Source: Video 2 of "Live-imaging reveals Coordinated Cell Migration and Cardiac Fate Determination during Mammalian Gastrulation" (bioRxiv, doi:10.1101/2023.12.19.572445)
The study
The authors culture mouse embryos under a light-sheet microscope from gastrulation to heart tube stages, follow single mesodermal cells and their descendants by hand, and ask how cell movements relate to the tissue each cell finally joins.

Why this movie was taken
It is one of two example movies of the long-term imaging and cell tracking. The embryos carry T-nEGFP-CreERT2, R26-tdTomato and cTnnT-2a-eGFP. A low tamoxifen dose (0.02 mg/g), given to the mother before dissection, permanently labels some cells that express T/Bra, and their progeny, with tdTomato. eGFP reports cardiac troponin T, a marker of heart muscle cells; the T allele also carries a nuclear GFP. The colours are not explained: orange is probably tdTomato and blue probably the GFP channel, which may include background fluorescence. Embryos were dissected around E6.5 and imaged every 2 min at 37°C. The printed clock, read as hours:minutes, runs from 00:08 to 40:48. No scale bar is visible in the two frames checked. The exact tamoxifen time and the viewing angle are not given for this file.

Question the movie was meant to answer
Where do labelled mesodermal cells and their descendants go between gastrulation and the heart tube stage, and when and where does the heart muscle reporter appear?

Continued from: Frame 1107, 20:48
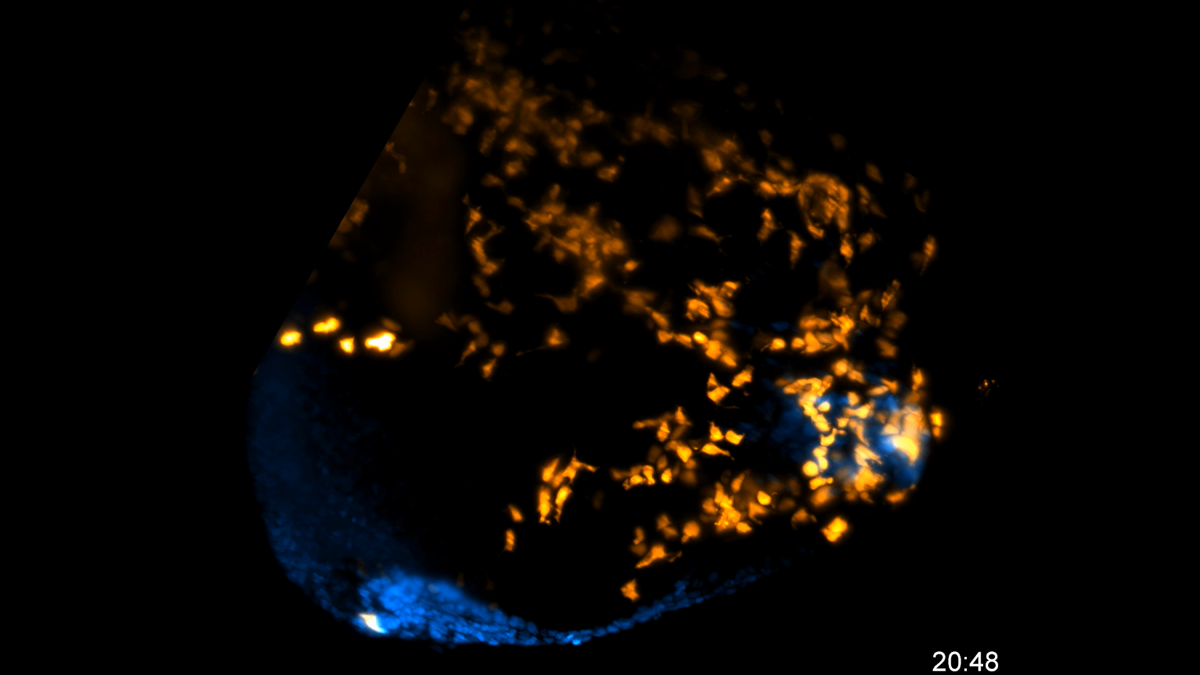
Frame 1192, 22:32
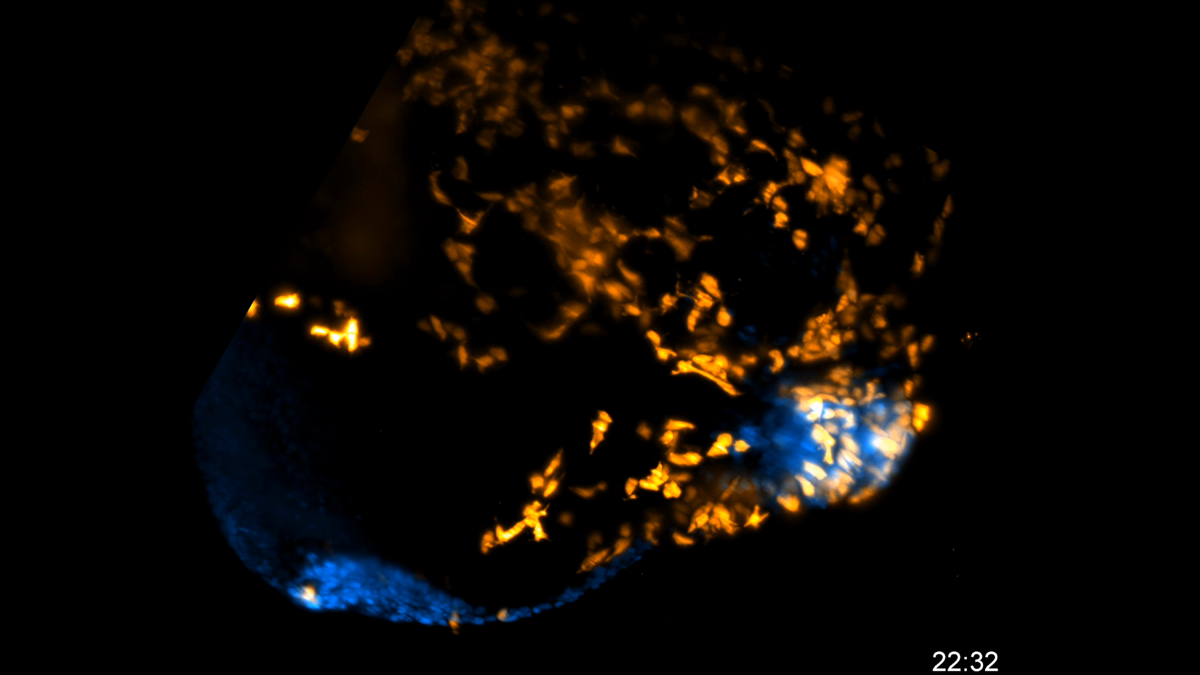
The anterior mesoderm has very probably begun cardiac differentiation. From about 21:26 the GFP-channel signal beside the bulge grows into a broad, coherent domain among the labelled cells, with small bright spots along its posterior edge. The T-nEGFP midline does not brighten alongside it, so a general gain in signal is unlikely. Many tdTomato cells now overlap it, favouring cTnnT expression in the cardiac crescent over autofluorescent endoderm, although superimposed layers could still mimic overlap.

At the crescent's proximal edge, two mesodermal cells stretch toward neighbours at 21:06 to 21:26, then join a band of long, aligned cells along the extraembryonic border. They may be early endothelial or cavity-lining cells; shape alone cannot decide.

In the posterior wing, one cell elongates strongly by 22:00, separates and shortens by 22:32, while its companions form a branched chain spreading distally. The proximal whorl collapses into a compact cluster, weakening my cavity idea. The posterior family stays proximal, now partly cut off by the imaged volume.

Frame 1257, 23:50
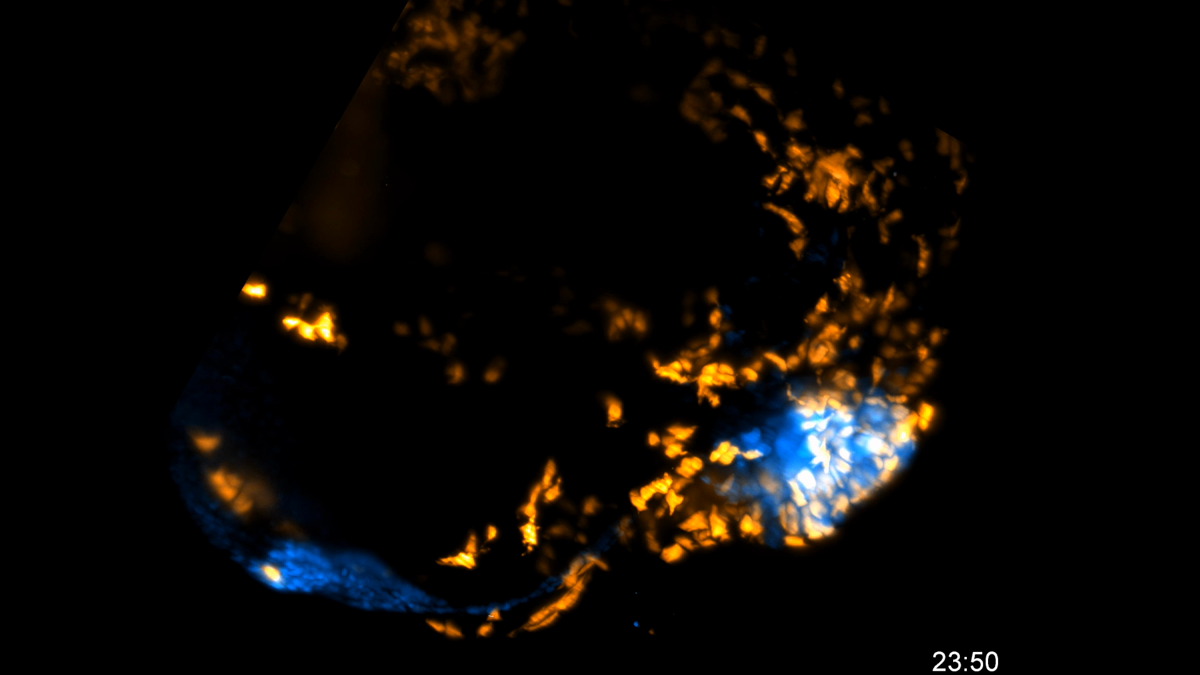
The anterior mesoderm is strengthening its cardiac programme. Between 22:42 and 23:50 the GFP-channel domain brightens steadily while T-nEGFP in the node stays level. At 23:10 about 60% of the in-focus tdTomato cells inside the domain stand out above the GFP around them, against a quarter expected from chance overlap; by 23:50 it is only a third against a fifth, as the tissue between them fills in. Some labelled cells are therefore probably cTnnT-positive mesoderm of the crescent, and cell-sized GFP-only spots at its posterior edge would be crescent cells that low-dose labelling missed. This favours heart muscle over endoderm autofluorescence, although layers may still overlap.

In the posterior wing, the branched chain splits by 23:12: a small angular group moves away distally and posteriorly, while the rest lengthen into a file. Neighbours that had stayed in contact are now parting.

Much of the extraembryonic mesh disappears by 22:42, just as blurred cells near the streak and elongated cells beside the midline file appear. That is too abrupt for migration and probably reflects a shift in imaged depth; the new midline cells may be mesoderm of the opposite side.

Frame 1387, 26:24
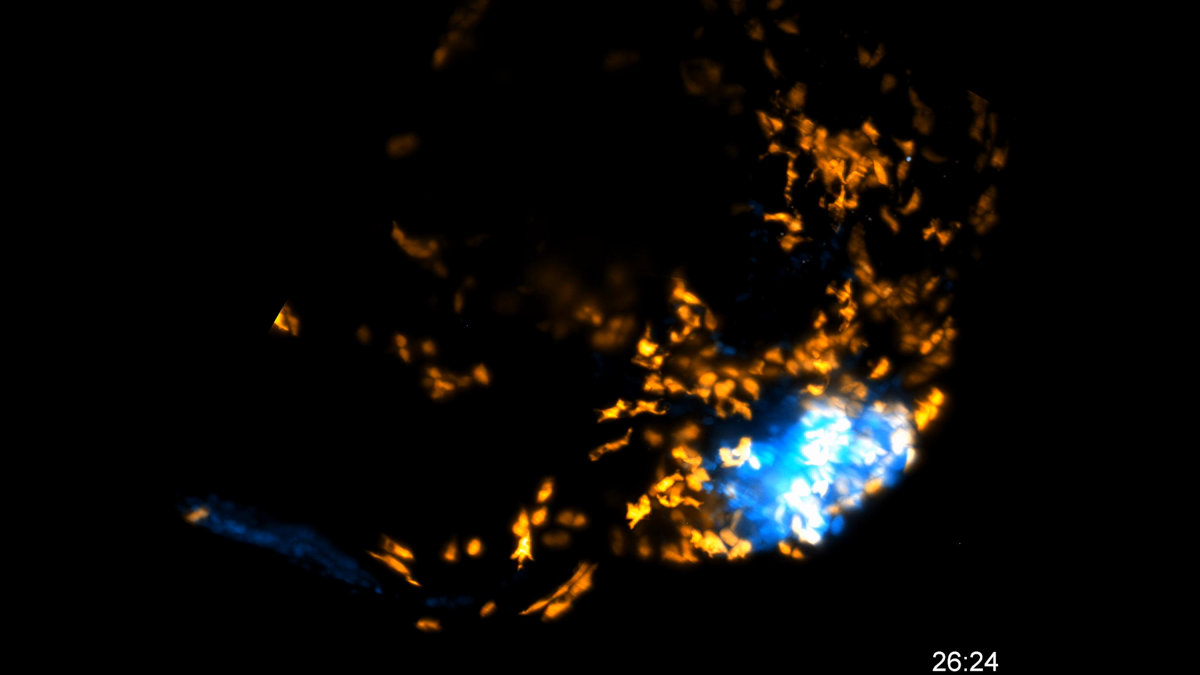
The heart-forming mesoderm continues to differentiate: its GFP-channel domain fills in and enlarges slightly until tdTomato cells and their surroundings merge into patches bright in both channels. T-nEGFP in the node stays level until about 25:00 while this happens, so rising cTnnT reporter expression fits better than a general gain in signal. The core now reaches the top of the display range, so neither further brightening nor which single cells are double-positive can be read there. No beating or tube shape can be read from these frames.

Beside the crescent, one mesodermal cell rounds at 24:42 and divides; by 25:06 its daughters are elongated and branched and renew migration away from the crescent. The small posterior-wing group also breaks up: its angular member becomes two parallel spindle-shaped cells by 25:36, which end close to the midline, while two companions stay compact. More proximally, faint scattered cells join into a thin chain by 25:36, then shorten into beads, so these contacts are transient.

The node region slims gradually, consistent with midline elongation, but its fading after about 25:30 and sharper loss at 26:00 accompany a shift in the imaged volume that also cuts off the posterior group.

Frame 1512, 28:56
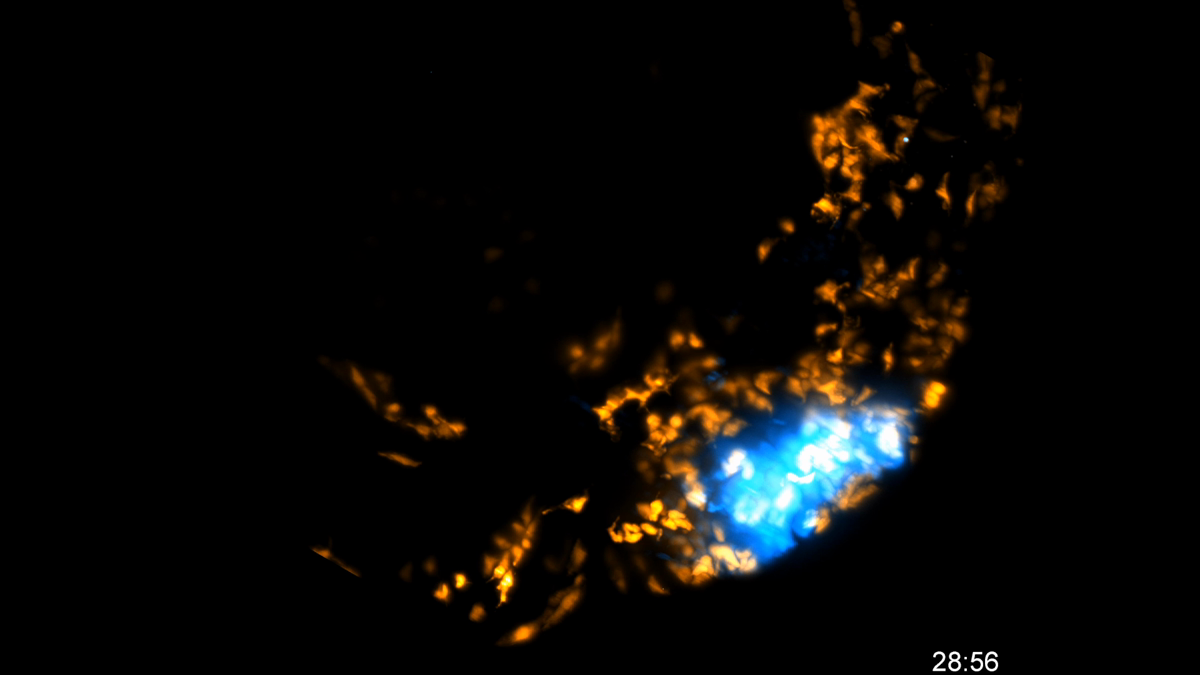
The heart-forming mesoderm is enlarging its differentiated territory. The cTnnT domain becomes a fuller, more continuous oval and lengthens by roughly a tenth, extending distally and posteriorly, where some tdTomato cells at the edge start to look double-positive. This fits neighbouring progenitors joining the differentiating crescent, although overlapping layers remain possible. The core is too bright on this display to show whether expression within it is still rising.

Cells around it remain mesenchymal. One cell near the crescent compacts by 27:16, elongates by 28:04 and moves toward the group near the midline, reaching it with a thin process by 28:56. Nearer the crescent, angular cells become a row of compact ones from 27:16, probably partly by division. At the proximal border, separate cells link into a branched arch from 28:28. It could be an early endothelial cord, but earlier links here were transient.

The T-nEGFP midline vanishes by 27:40. A labelled cell at its tip disappears too, so the midline probably left the imaged volume rather than switching T off.

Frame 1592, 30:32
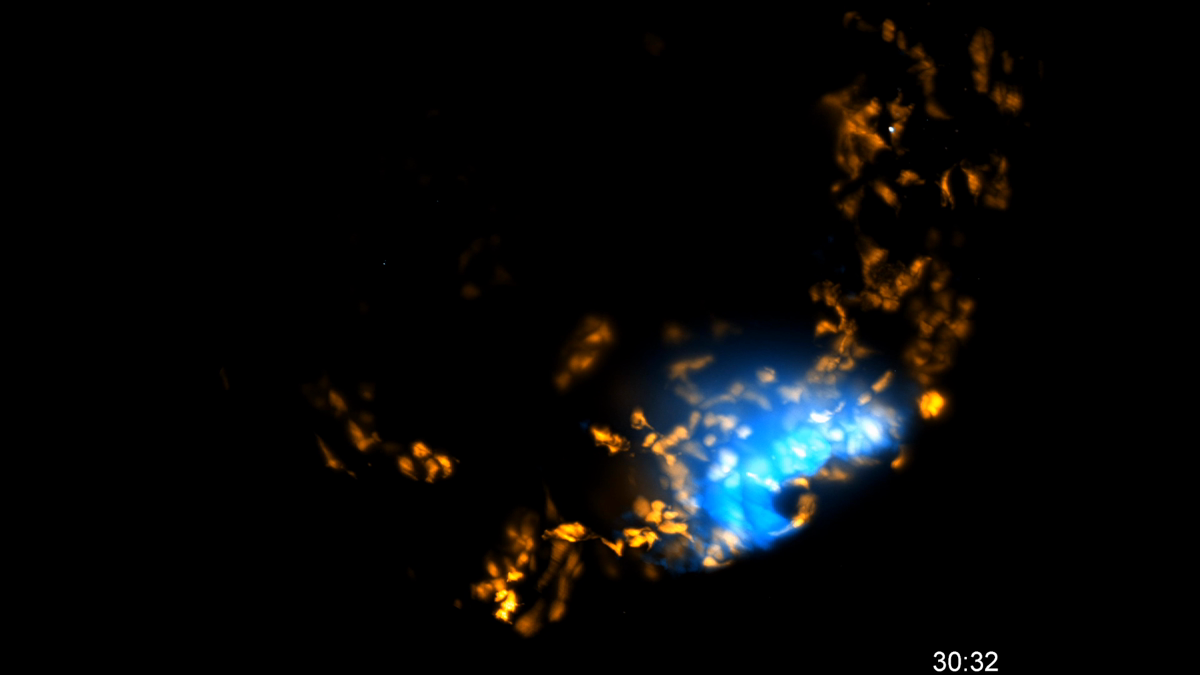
The heart-forming mesoderm is changing shape as well as differentiating. A dent in the outer border of the cTnnT domain deepens from about 29:26 into a rounded, unlabelled pocket by 30:00, and persists, so the domain now bends in a C around it. tdTomato cells with little or no cTnnT signal curve along its outer side. Folding of the crescent around a forming cavity would fit; the curved cells could be endocardial or cavity-lining cells, but their shape cannot identify them, and no closed tube is visible.

From about 29:50 the proximal edge of the domain also starts to advance as a diffuse dome over dimmer labelled cells, and the domain covers about a third more area by 30:32. A step at 30:02 comes with a shift in imaged depth, but the advance runs on either side of it. The crescent is probably beginning to bulge outward; in another embryo of this study, filmed from the front, a similar dome rises over the middle of the crescent. In other live imaging this remodelling proceeds with little new differentiation (PMC5731822).

The branched arch curls into a ring-like cord by 29:44 but is mostly lost at that depth shift, so its endothelial identity remains untested.

Distally, the cell that left the crescent's surroundings stretches back toward the compact row, and by 30:32 thin processes nearly bridge the two groups.

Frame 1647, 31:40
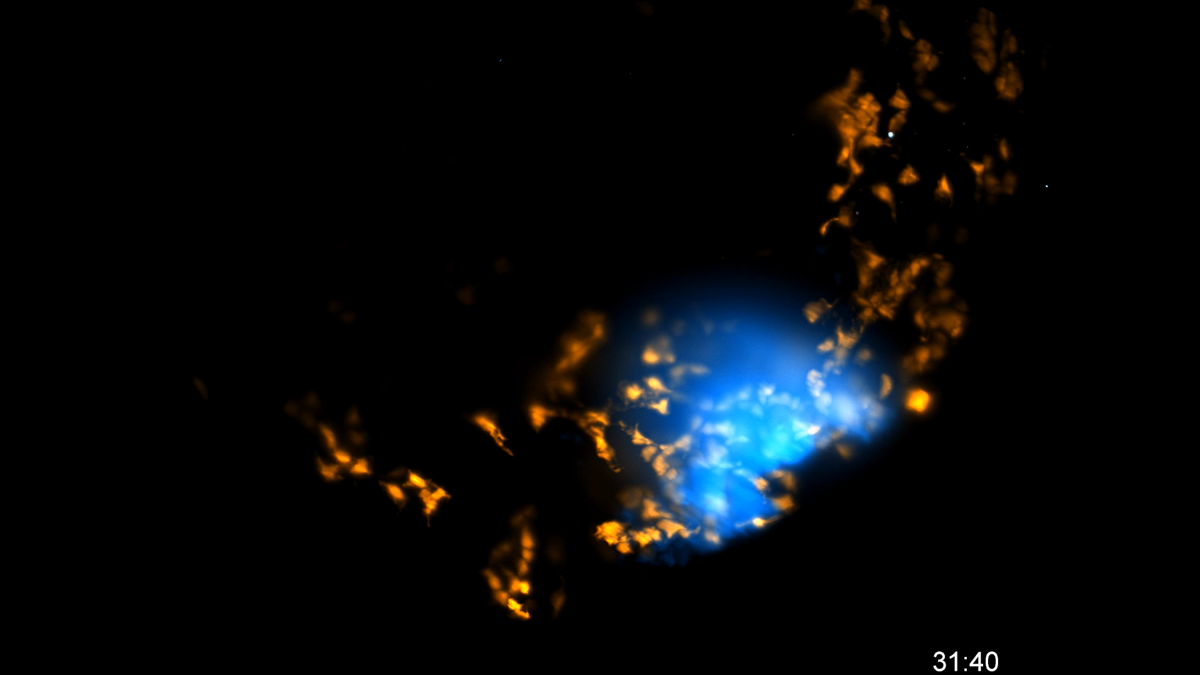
The heart-forming region keeps reorganising, and the boundary between it and its surroundings is still being crossed by single cells. The mesodermal cell that was stretching between the two distal groups leaves the cells near the midline, shortens by 31:02 and packs against the compact row by 31:40. Its earlier departure was therefore reversible, and position at one moment did not fix its route.

At the crescent's posterior edge, an angular cell branches, then draws out into a long strand by 31:26, while neighbours keep thin processes between them. Labelled cells also appear farther posteriorly from about 31:16, more likely entering the imaged volume than migrating that fast.

tdTomato cells wrap more completely around the pocket, while the notch in the cTnnT domain behind them stays open. This fits folding around a cavity, possibly with endocardial lining. The cTnnT dome keeps advancing proximally at a steady pace and covers about a quarter more area by 31:40, without any jump in imaged depth, so the heart tissue is probably bulging outward or turning into view. I still see no closed tube or beating.

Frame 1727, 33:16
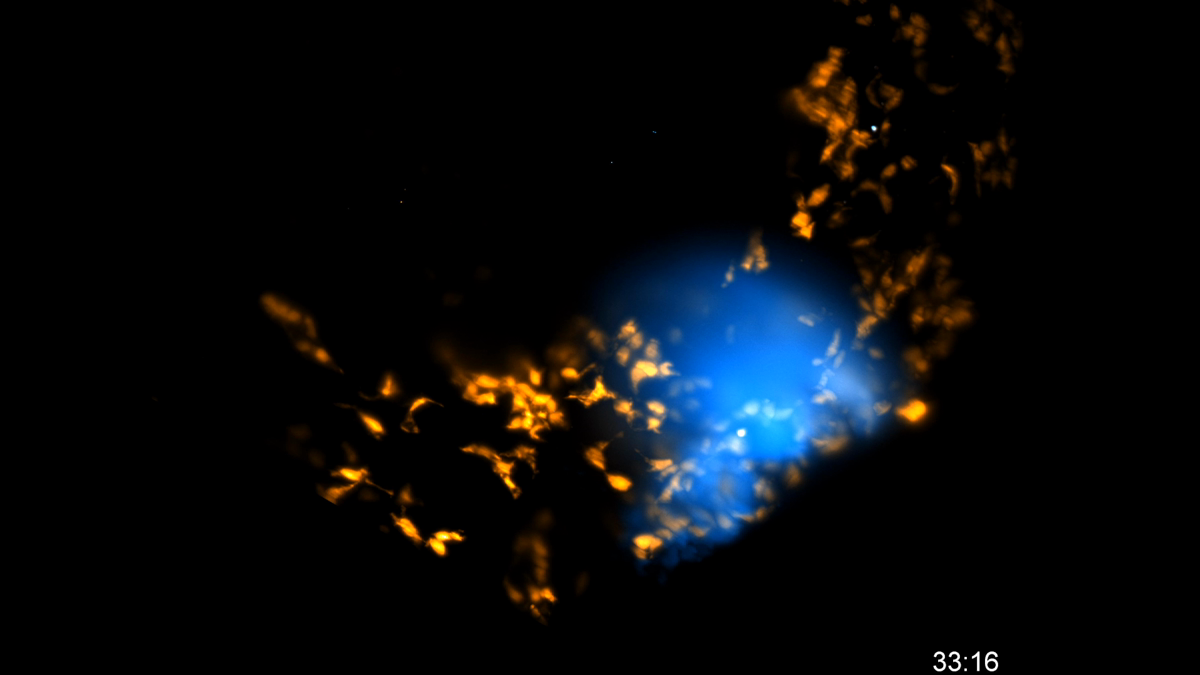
The heart-forming region is folding more deeply. The notch in its outer border persists, though labelled cells now partly hide it, and by 33:16 it has widened into a cleft between the bright cTnnT core and a dimmer distal arm. A second dark cleft opens inside the anterior border from about 32:30, leaving a narrow cTnnT rim outside it. A heart wall bending around one or more cavities would fit, but blur hides whether any space is closed. The dome meanwhile grows by about another fifth in area.

The compact row at the distal-posterior edge opens out, and by 33:16 many spindle-shaped tdTomato cells lie roughly parallel across the distal part of the domain. They are no brighter in the GFP channel than their surroundings, so they more likely lie over heart muscle than belong to it. At the distal tip, cell-sized GFP spots without tdTomato are probably differentiating cells that labelling missed.

Posterior to the heart region, one elongated cell rounds up brightly at 32:56 and gives way to a branched group by 33:16, probably a division followed by renewed protrusion. The dense cluster nearby emerges abruptly from about 32:22, so it probably entered the imaged volume as the embryo turned or grew.

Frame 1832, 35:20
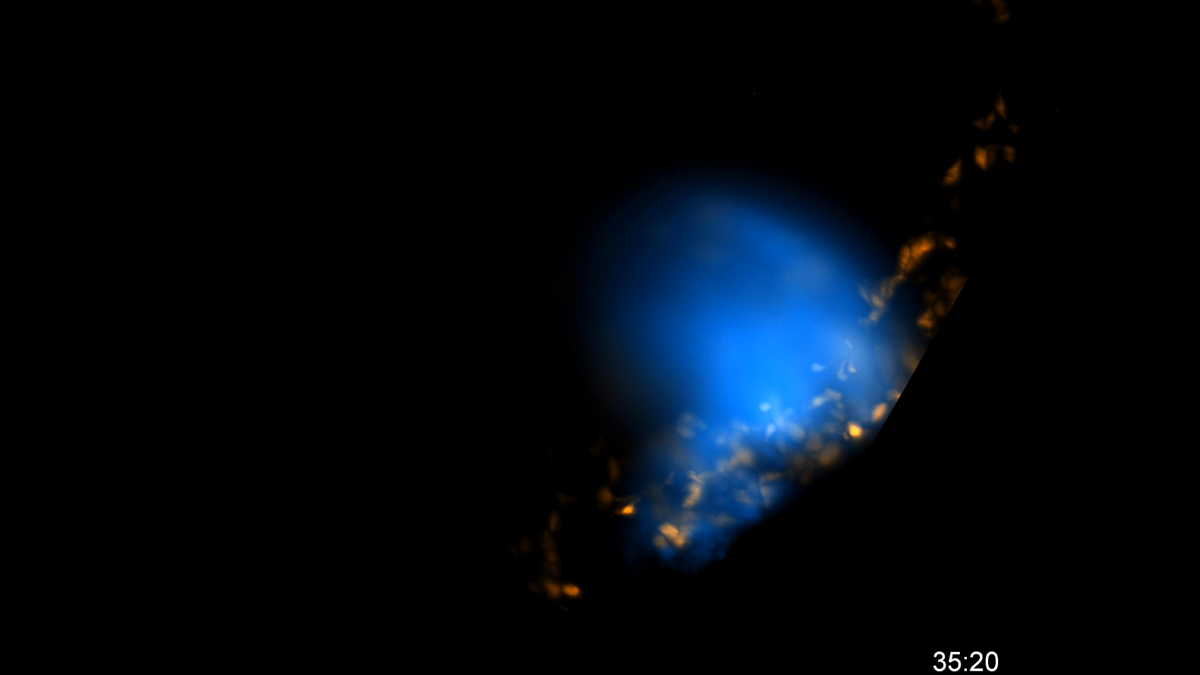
The heart region keeps its strong cTnnT signal while the mesoderm around it stays motile. Posterior to the heart, the dense labelled group loosens into more distinct, rounded or angular cells by 34:14, and some send thin processes toward the heart's edge, where one cell extends several fine filaments. Distally, a branched cell compacts and brightens at 33:36, becomes spiky by 33:54, and by 34:38 gives way to separate elongated cells. Division followed by renewed protrusion is plausible, but no clear pair of rounded daughters is visible.

Nearly all these posterior cells and much of the extraembryonic mesh vanish between 35:02 and 35:20. A straight cut along the anterior border shows that the imaged volume has shifted, so this is neither migration nor cell death. The cTnnT dome persists without the overlying cells, supporting a source at another depth. Some cells I called double-positive may therefore have been tdTomato cells lying over heart muscle. I still cannot resolve a tube or beating.

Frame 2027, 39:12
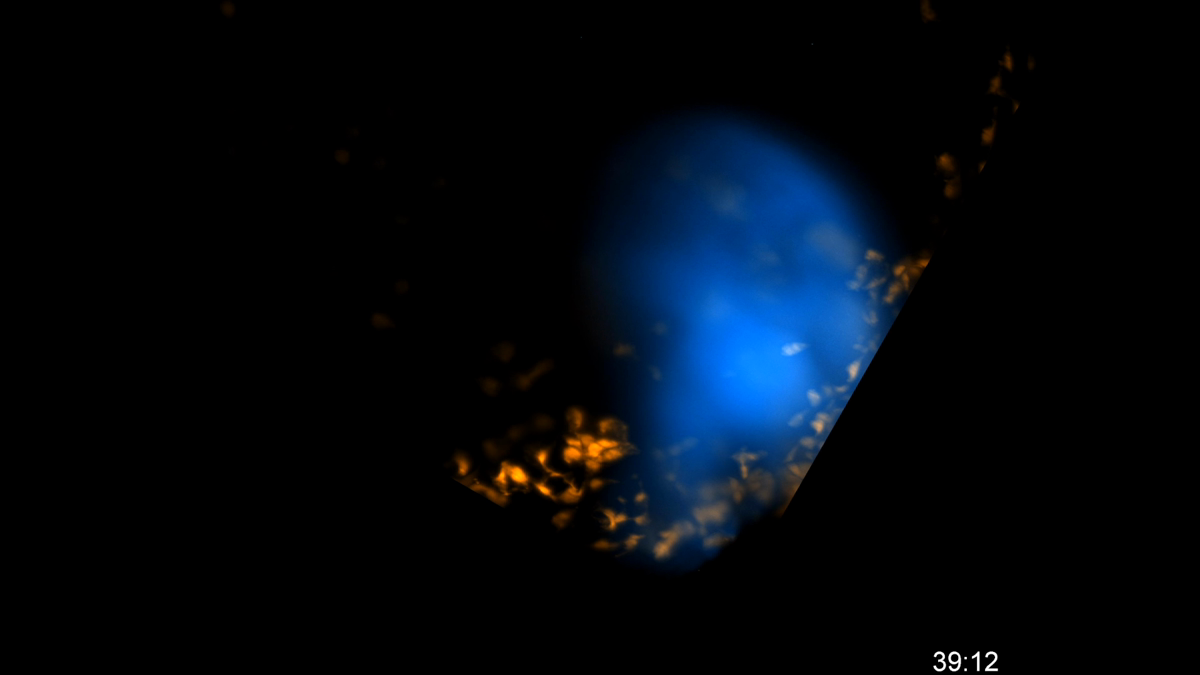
The cTnnT domain keeps extending proximally. Its proximal edge advances through most of the interval, lengthening the domain by about 15% between 35:24 and 38:30, while its width scarcely changes and the brightest core stays near its earlier position. Heart growth or bulging toward a tube could do this, but so could turning of the embryo, and the signal is too diffuse to reveal walls or a closed lumen. Frames minutes apart also cannot show beating.

At the distal heart border, labelled cells are still rearranging. A thin strand of cells at 36:00 becomes a branched, three-armed chain by 36:38, then separates into spindle-shaped cells that mostly follow the border by 39:12. These could be cells covering or lining the heart, and their pale appearance may only be cTnnT light from beneath. One cell over the core brightens and elongates from 37:54, shifting only slightly.

Outer border cells lost earlier return by 36:00, then are cut off again from about 37:30, confirming a shifting imaged volume. Posteriorly, a bright group appears by 37:54 and a dense clump beside the heart by 39:12, probably entering view rather than migrating in.

